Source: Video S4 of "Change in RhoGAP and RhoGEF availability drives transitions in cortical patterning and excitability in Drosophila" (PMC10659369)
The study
The authors ask how Rho regulators (RhoGEFs and RhoGAPs) control actomyosin patterning and dynamics at the cell cortex, in nurse cells of the Drosophila egg chamber and in the early embryo.

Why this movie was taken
Sqh (myosin regulatory light chain) is tagged in all cell types, including the somatic follicle cells lying over the germline nurse cells. To separate the two sources, Zip (Zipper, myosin heavy chain) tagged with GFP was expressed only in the germline by Gal4/UAS. Left panel: germline-specific Zip. Right panel: ubiquitous Sqh. The caption calls both GFP although it says all clips show the same egg chamber, so the second fluorophore is unsure. Egg chambers were dissected and cultured ex vivo; images are confocal maximum-intensity projections. Three clips are joined: steps of 20 s in the first two and 12 s in the last. Scale bars 50 µm in the first two clips, 20 µm in the last. Printed clock is hr:min:sec, from 00:00:00 to 02:29:11.

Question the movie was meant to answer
What does myosin do over time in each panel, and which myosin behaviour, if any, belongs to the nurse cells rather than the overlying follicle cells?

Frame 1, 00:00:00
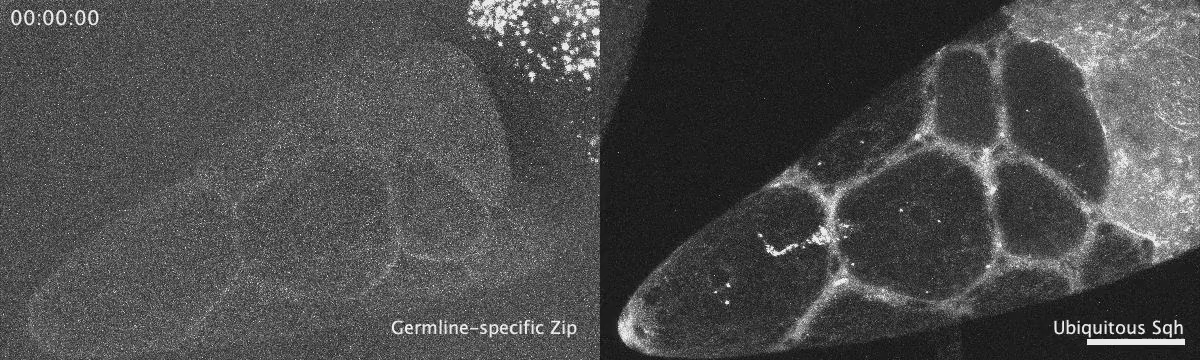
This is a Drosophila egg chamber, in which germline nurse cells supply an oocyte through ring canals and somatic follicle cells wrap both: thin, stretched cells over the nurse cells and a thick columnar layer over the oocyte. In other work, nurse cells late in oogenesis empty their cytoplasm into the oocyte ("dumping"), at first without needing myosin contraction, then helped by waves of cortical actomyosin. Myosin II pairs heavy chains (Zip) with regulatory light chains (Sqh). A projection stacks the thin follicle layer onto the nurse cell cortex, so Sqh alone cannot say whose myosin is moving; germline-only Zip can.

The nurse cells are still large and rounded-polygonal, some about 80 µm across, so they have probably not emptied much, perhaps around stage 10B–11. Sqh is concentrated along their borders, at the anterior tip and across the tissue over the oocyte, where much of it is probably in columnar follicle cells. Germline Zip is weak and noisy, but it traces several of the same nurse cell borders, so some of that myosin belongs to the germline. It is not enriched over the oocyte as Sqh is, which fits germline restriction; the bright granules there are probably autofluorescent yolk. One frame cannot show whether either pool is contracting.

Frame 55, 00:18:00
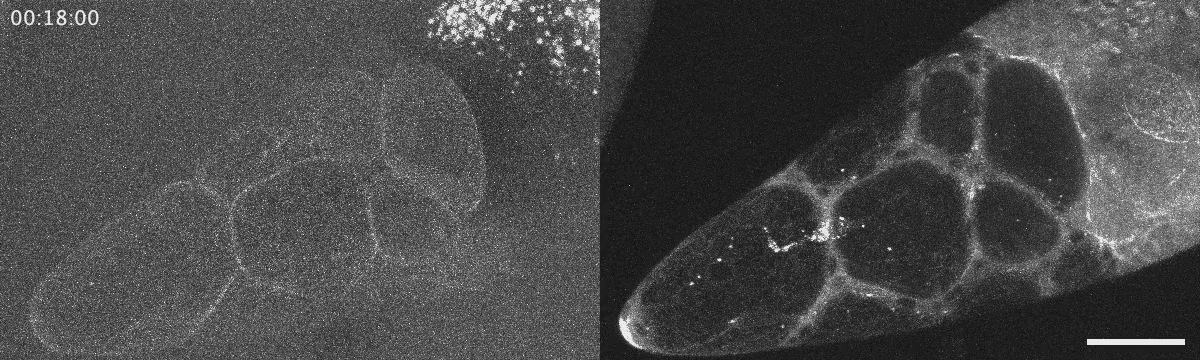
The nurse cells are probably beginning to pass cytoplasm to the oocyte. The central nurse cell has narrowed from about 80 to 70 µm, losing about a fifth of its cross-section, whereas the large cell beside the oocyte has hardly changed. The nurse cell–oocyte border has moved gradually, by roughly 12 µm, toward the anterior, and the yolk-filled oocyte has advanced with it. The anterior tip has stayed put, so drift of the whole chamber does not explain this, although turning or refocusing could contribute.

For the first 12 min germline Zip is a faint, smooth outline, as expected of the early, wave-free transfer known from other work. At about 13–17 min it brightens on many nurse cell borders, by roughly half on the central cell, then begins to fade. The background and Sqh do not brighten with it, so this is probably a transient recruitment of myosin to the nurse cell cortex rather than a change in illumination. On the cell beside the oocyte it is not quite simultaneous: the anterior side brightens first, the outer end and the border with the smaller neighbour a few minutes later, a first hint of moving activity. Sqh patches at nurse cell corners brighten and fade without clear Zip counterparts, so they are probably follicular, but weak Zip could hide a germline share. Sqh at the anterior tip has become more concentrated.

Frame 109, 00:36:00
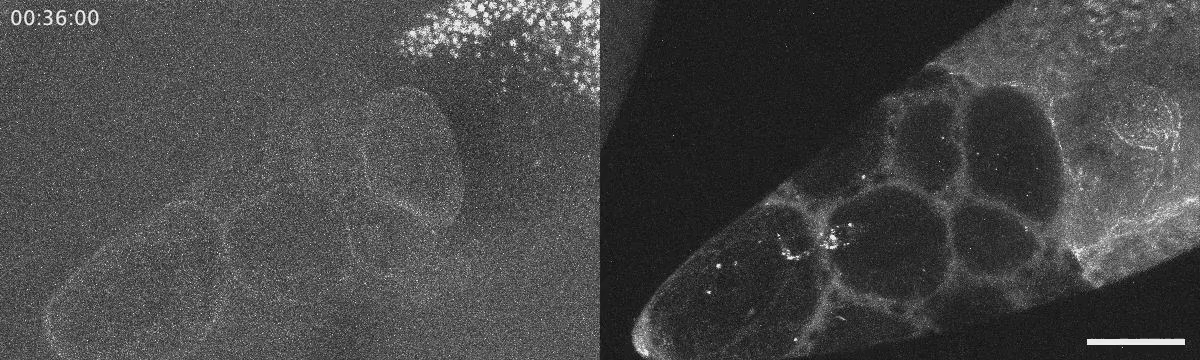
The nurse cells are still emptying, probably into the oocyte, and local myosin pulses have begun in at least one of them. The central nurse cell has shrunk in both dimensions, from about 70 to roughly 60 µm, while the cell beside the oocyte is only slightly shorter. The oocyte border has moved another 10 µm or so anteriorly, with yolk following, and the anterior tip has shifted several micrometres the opposite way, so the compartment is shortening from both ends.

On the cell beside the oocyte, germline Zip flares on the border with the smaller neighbour at about 20, 25, 30 and 35 min, with activity on its anterior side and outer end at other times in each cycle. The sides brighten out of step, so refocusing does not explain it. The cell's outline stays smooth, so the pulses do little visible work yet, and a shared border could also carry the neighbour's myosin. After its earlier transient, Zip on the central cell falls to a faint outline although that cell shrinks most, which argues that its emptying does not depend on strong contraction.

Sqh on these borders is too bright and diffuse to reveal the pulses. Over the oocyte, Sqh marks a rounded patch edged by bright arcs without matching Zip, probably a dorsal appendage primordium: from stage 10B–11 its follicle cells constrict and rearrange into a tube [PMC7534437]. Sqh at the anterior tip has dimmed.

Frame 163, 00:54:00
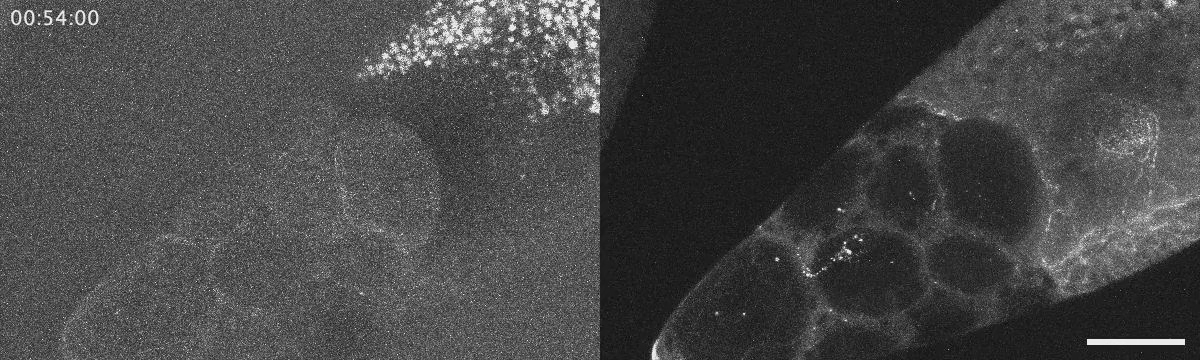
The nurse cells keep emptying while germline myosin now sweeps repeatedly around the cell beside the oocyte. From 36 to 54 min Zip flares on this cell's border with the smaller neighbour at about 39, 44, 49 and 53 min, roughly every 4.6 min. The activity travels: the sweep ending at 39 min comes from the outer end along the anterior side, whereas from 44 min each flare starts at the small-neighbour side and reaches the outer end 2–3 min later. A reversal is what self-organising waves can do, perhaps through cycles of Rho activation and inhibition. The sides peak out of step, so focus or illumination cannot be the cause, although the neighbour may contribute at the shared border.

These waves barely deform the cell. It shortens from about 68 to 63 µm but becomes slightly wider, so its section hardly falls. The central cell, with only a faint and fading Zip outline, shrinks from about 60 to 50 µm in one dimension and 55 to 42 in the other. Early volume loss therefore does not follow local myosin. The oocyte border has advanced roughly 20 µm with yolk behind it; the anterior tip also retracts, though it reaches the edge of the field.

Sqh follows these waves too weakly to reveal them. Short Sqh streaks along the oocyte border between 39 and 45 min lack clear Zip matches and are probably follicular. Broad, diffuse Sqh persists between nurse cells, perhaps from follicle cells extending there.

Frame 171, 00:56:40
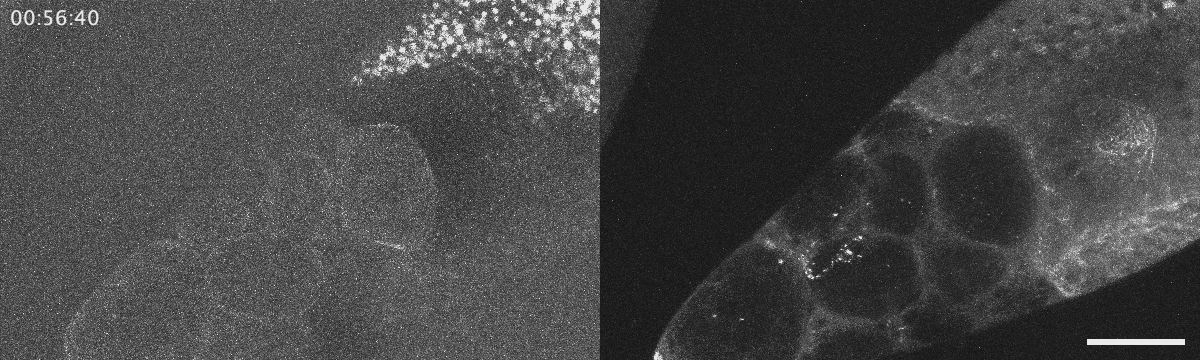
The nurse cell beside the oocyte carries another myosin wave around its cortex, here followed nearly all the way. Germline Zip leaves the border with the smaller neighbour after about 53:20, lights the side facing away from the oocyte (54:00–54:20), then the outer end (54:40–55:40) and the oocyte-facing side (about 56:00), and by 56:20–56:40 a short bright stretch is back on the small-neighbour border. A circuit of less than 4 min keeps the direction of the preceding sweeps and fits a travelling wave better than unrelated pulses. The cell is hardly smaller, but its rounded outline has become somewhat flatter and more angular. Brief Zip arcs also appear at smaller neighbours, so activity is spreading beyond one cell.

Because Zip is germline-restricted, the wave belongs to nurse cells. In Sqh it is barely separable from the diffuse signal between cells, which is just the ambiguity this experiment was built to resolve. A Sqh loop forming at the lower corner of the oocyte border lacks a clear Zip match and is probably follicular.

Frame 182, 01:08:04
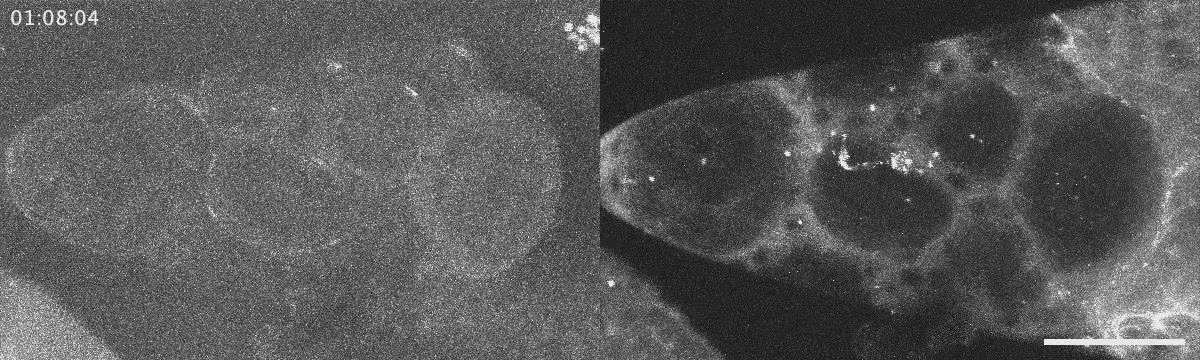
The nurse cells are still part-full, and the myosin waves have not produced rapid emptying. Filming has been restarted with the chamber turned and enlarged, so movement between these frames cannot be read as migration or contraction. By the scale bars, the large cell beside the oocyte is little changed at about 50 by 60 µm. The central cell measures roughly 50 by 33 µm, down from about 51 by 40, suggesting uneven loss, although the new orientation could contribute.

Germline Zip outlines the rounded cells, with brighter stretches between the anterior and central cells and a few short streaks nearby, so several cells probably have local cortical activity; one frame cannot show whether it travels. Broad Sqh fills the spaces between nurse cells, outside most Zip outlines. In other work, stretched follicle cells invade these spaces as dumping continues [PMC8228772], and this is probably what Sqh shows. It surrounds small dark pockets about 5 µm wide, perhaps vacuoles or nuclei of those cells. Sqh lines and linked loops at the oocyte border also lack clear Zip matches, supporting a follicular source.

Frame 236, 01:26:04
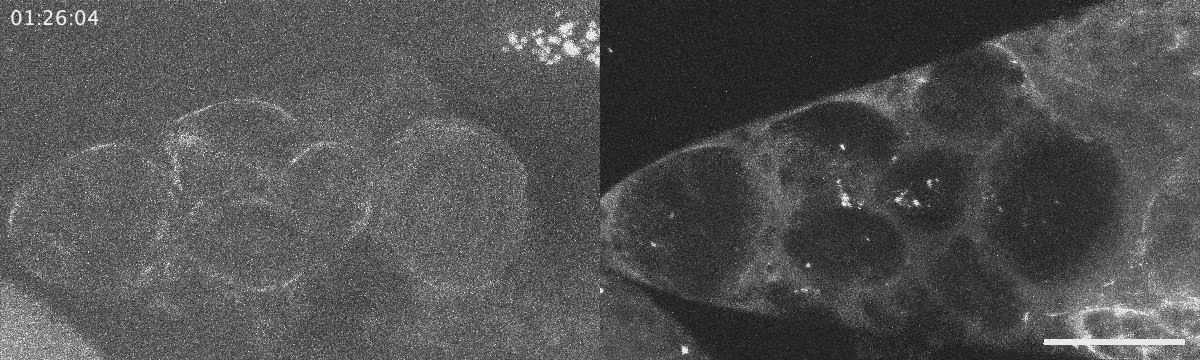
The nurse cells are now in a strongly contractile phase, with germline myosin waves running on several of them at once. Zip arcs return to the cell beside the oocyte at about 01:10, 01:15, 01:19 and 01:23, shifting between the sides that face the other nurse cells, and sweep along the central cell about every 4 min. Other arcs mark the junction of anterior and central cells and a smaller neighbour at 01:20. Waves have therefore spread to more cells while keeping roughly the tempo seen before.

The upper nurse cell shows what they can do. Zip lines its anterior flank at 01:22–01:23, when the cell is compact and round, and then its underside at 01:24, where the border curves like a cup. By 01:26 the cell is broad and flattened against the chamber wall, with Zip along its outer face. Such reshaping fits local cortical contraction, although squeezing by neighbours or focus could contribute.

Sqh forms matching arcs on the flank at 01:23 and the underside at 01:24, so some Sqh is germline after all; elsewhere the diffuse, probably follicular signal hides it. Emptying continues unevenly: the anterior cell shortens from about 68 to 53 µm, the central cell from about 50 to 41 µm, and the cell beside the oocyte loses roughly an eighth of its section after 01:11, while yolk advances.

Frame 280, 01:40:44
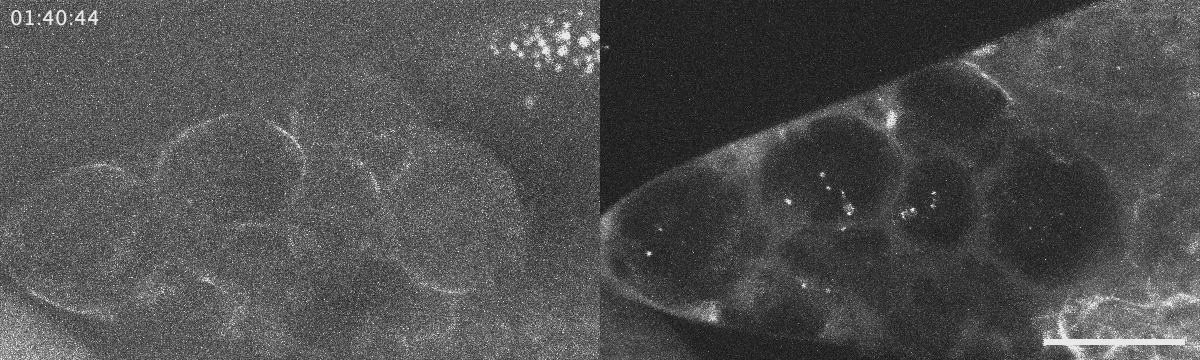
The upper nurse cell is contracting and relaxing repeatedly rather than shrinking steadily. Germline Zip lines its outer face at about 01:26, 01:31, 01:35 and 01:40, close to every 4.7 min, the same tempo as the waves on the cell beside the oocyte. The cell is broad when the outer face is marked. Zip then strengthens on the anterior flank and reaches the underside as a hazy, grainy patch, probably cortex seen face-on, while the cell becomes compact or irregular at 01:27–01:28, 01:32–01:33 and 01:37–01:38. Around 01:36–01:37 both flanks are lined together and the whole ring narrows, so not every cycle is a single clean wave. By 01:40 the cell is round again and nearly 50 µm across.

Its recovery, while the central cell below looks smaller and hazier, suggests that cytoplasm may shuttle between nurse cells through ring canals; neighbour pressure or focus could also contribute.

Sqh forms matching arcs on the flanks at 01:33 and a strong one on the anterior flank at 01:36–01:37, strengthening the case for a germline share. The persistent Sqh line near the oocyte lacks a clear Zip match and is probably follicular. Zip also relocates on the cell beside the oocyte, which loses about a sixth of its section, and yolk advances just 4 µm, so net emptying is slow.

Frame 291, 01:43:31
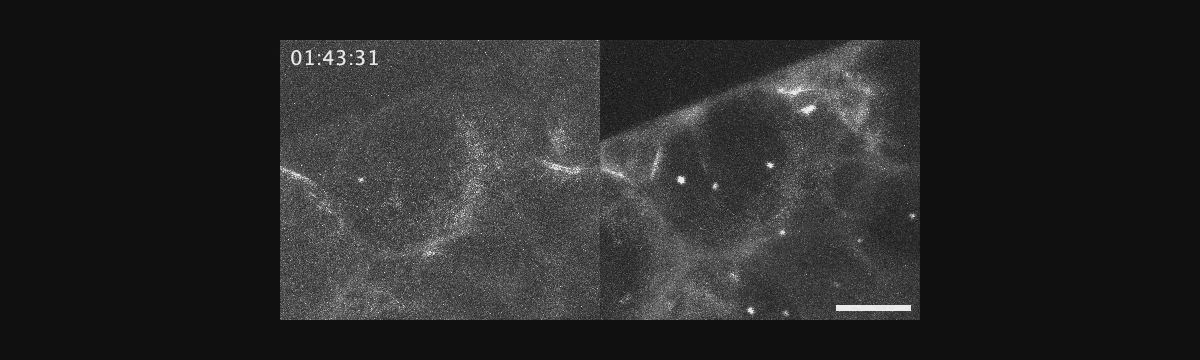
The upper nurse cell is probably in another contraction cycle, with germline myosin now gathered on its oocyte-facing flank. After recovering to about 50 by 40 µm at 01:40, it measures roughly 37 by 43 µm by the new scale bar, so it has narrowed along the anterior–posterior direction. Filming resumes at higher zoom after almost 3 min, so the contraction itself was not recorded, and a changed focal depth could account for part of the narrowing.

Zip forms a broad, grainy band down that flank and underneath, instead of the thin outer arcs seen before; probably the active cortex is tilted and partly viewed face-on. Sharper Zip arcs mark the anterior cell's shoulder and a neighbour toward the oocyte, so several nurse cells are active at once.

Sqh matches Zip clearly at the anterior cell's shoulder, further evidence of a germline share. The short Sqh streak on the upper cell's anterior side and the bright patches at its outer posterior corner lack Zip and are probably follicular.

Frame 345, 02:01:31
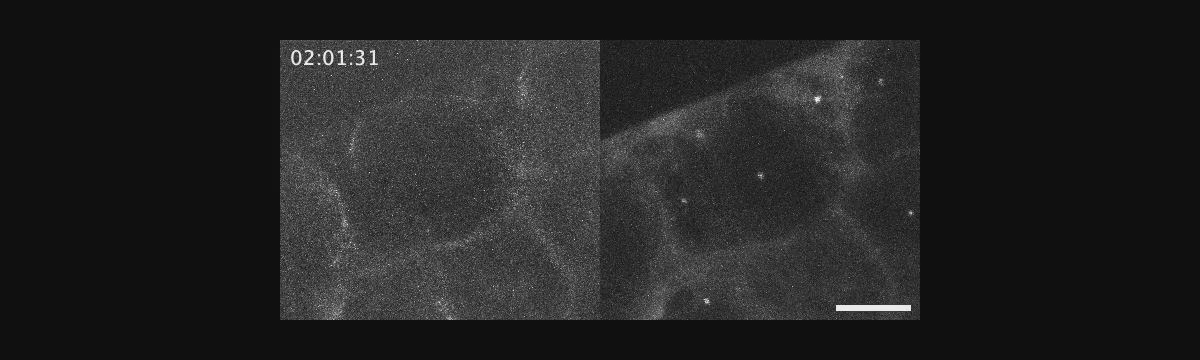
A myosin wave circles the upper nurse cell almost twice, while the cell contracts and relaxes with little sign of net emptying. Germline Zip passes from the oocyte-facing flank to the underside (01:44), the anterior flank (01:45), the outer face (01:47–01:49), the posterior shoulder and oocyte-facing flank (01:50–01:52), the underside (01:53), the anterior flank again (01:55), the outer face (01:57–01:59) and the posterior shoulder (02:00). Neighbouring stretches light up one after another, so this is continuous travel, not separate pulses; cycles of Rho activation and inhibition are a likely cause. One circuit takes a little over 9 min by the printed clock. That clock advances 20 s per frame, but this clip is described as 12 s per frame; if so, a circuit takes about 5.5 min, nearer the earlier tempo.

The cell widens from about 37 to nearly 50 µm by 01:47, becomes less regular by 01:52 as Zip lines its flank and underside, is compact at 01:55 with the cell beneath bulging against it, and recovers to about 44 by 40 µm. Neighbours flare too, so squeezed cytoplasm may pass between nurse cells.

Sqh follows Zip faintly along the outer face and underside, and on the anterior cell's upper arc at 01:58, strengthening its germline share. Its probably follicular patches at the outer posterior corner have weakened.

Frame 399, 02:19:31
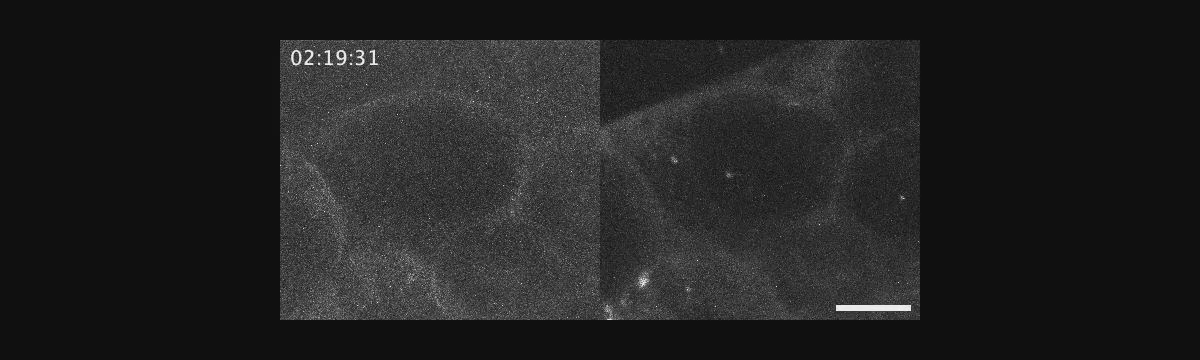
The upper nurse cell carries two more turns of the circling wave, again without net emptying. Zip lines its anterior flank at 02:02–02:03, where the border dents inward, and the outer face at 02:06–02:08. It then moves to the posterior shoulder (02:09), the underside (02:11–02:13), the anterior shoulder (02:14) and back to the outer face (02:15–02:18). Both the order and the interval of about 9 min on the printed clock match the previous turns. The underside also shows Zip out of turn, partly because neighbours share that border, so the wave is not the only activity there. Zip is weaker than in earlier turns; bleaching alone could explain that.

The cell is compact at about 02:03–02:07, roughly 42 by 34 µm by the end, then rounds up, and ends broad and flat at roughly 50 by 36 µm. By then its anterior end spreads over the sloping shoulder of the anterior cell, whose flank is lined with Zip. That neighbour may be contracting and pushing cytoplasm or its own bulk aside. By 02:19 only a faint Zip outline remains on the upper cell, as in relaxation.

At 02:07, Sqh matches Zip on this outer face and on the anterior cell's top, clearly a germline share. The lasting Sqh spots below the anterior cell mostly lack Zip and are probably not germline myosin.

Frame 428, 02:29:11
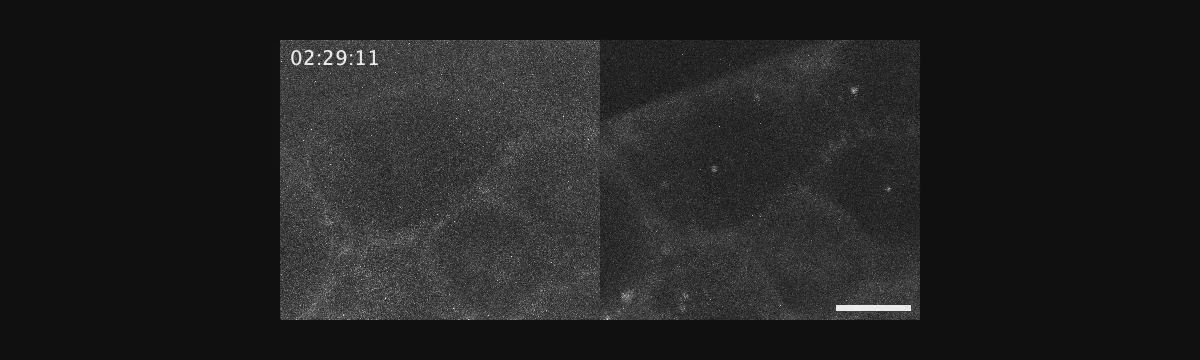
The upper nurse cell goes through another contraction and recovery, still without clear net emptying. It narrows from about 50 to 44 µm by 02:22–02:24, widens again by 02:25, and ends with its underside bulging between its neighbours.

Germline Zip brightens on the outer posterior shoulder at 02:21, then lines the oocyte-facing flank as that side moves inward, as expected if myosin there pulls the cortex in. Zip then marks the underside from 02:24, reaching its anterior part by 02:25–02:28. This repeats the direction of the earlier turns, so the wave persists, although neighbours share these borders and could contribute. A faint line returns to the outer face near 02:26, on time for the roughly 9 min interval by the printed clock but much weaker than before, with the underside now active at the same moment. The rhythm therefore continues while the signal fades, and weaker recruitment cannot be told from bleaching. The Zip arc on the anterior cell's flank fades within 2 min.

Sqh follows Zip on the oocyte-facing flank and underside, so these pulses belong to nurse cells. Sqh at the outer posterior corner lacks Zip and is probably follicular.

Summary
Nurse cells feed the oocyte through ring canals while cortical myosin can squeeze and reshape them; follicle cells with their own myosin wrap both. From 00:00 to 00:54 the nurse cells shrank unevenly: the central one lost about two thirds of its cross-section, the one beside the oocyte about a tenth. The oocyte border moved anteriorly with its yolk. For 12 min germline Zip was a faint, smooth outline, fitting the wave-free transfer known from other work, then brightened briefly on many borders at 13–17 min.

From about 20 min Zip flared repeatedly on the cell beside the oocyte, and by 38–57 min it swept around that cell about every 4.6 min, reversing direction once, with little deformation. By 01:08–01:41 strong waves ran on several cells, and the upper nurse cell flattened, narrowed and recovered with them. From 01:44 to 02:29 a wave circled that cell again and again in one direction, every 9 min or so by the printed clock, without clear net emptying. That myosin drives the shape changes is likely but inferred from timing, since focus and neighbours also contribute.

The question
The movie answers it well. Germline-restricted Zip forms travelling, recurring cortical waves, first gentle (00:38–00:57), then strong and accompanied by nurse cell deformation (01:22–01:26, 01:44–02:01, 02:06–02:18). That behaviour belongs to nurse cells.

Sqh reports a mixture. It follows Zip on the upper cell at 01:23, 01:33, 01:36 and 02:07, and on the anterior cell's shoulder at 01:43:31, so it includes germline myosin. Its diffuse signal between nurse cells, its patch over the oocyte and its lines and loops near the oocyte border lack clear Zip matches and are probably follicular. Early on, the germline waves are almost invisible in Sqh. Weak, noisy Zip could still miss a germline share, and at shared borders it cannot say which nurse cell is active.

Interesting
First, the wave interval seems to double, from about 4.6 min in the first two clips to about 9 min in the last. The last clip's clock advances 20 s per frame although its step is given as 12 s; with 12 s the interval would be about 5.5 min, nearly unchanged. I think the clock is the likelier error, but only the acquisition record can settle it.

Second, emptying and waves do not coincide. The central cell shrank most while its Zip was faint, whereas the cell beside the oocyte carried waves yet kept its size until about 01:11, then lost roughly a quarter of its section by 01:41. In other work, cells connected directly to the oocyte are thought to empty first, so this neighbour may lack a direct connection, or may be refilled from others. This is tentative; labelled ring canals and 3D volumes would show it. The upper cell's cycles likewise could be cytoplasm shuttling between nurse cells or shape change at constant volume.

Third, diffuse Sqh surrounding small dark pockets fills the gaps between nurse cells by 01:08–01:26. Stretched follicle cells are probably invading, as they do during dumping before helping to clear nurse cells [PMC8228772]. I am fairly confident that it is largely not germline, less so about whether the pockets are vacuoles or nuclei. Follicle-specific membrane, nuclear and lysosome markers would test this.

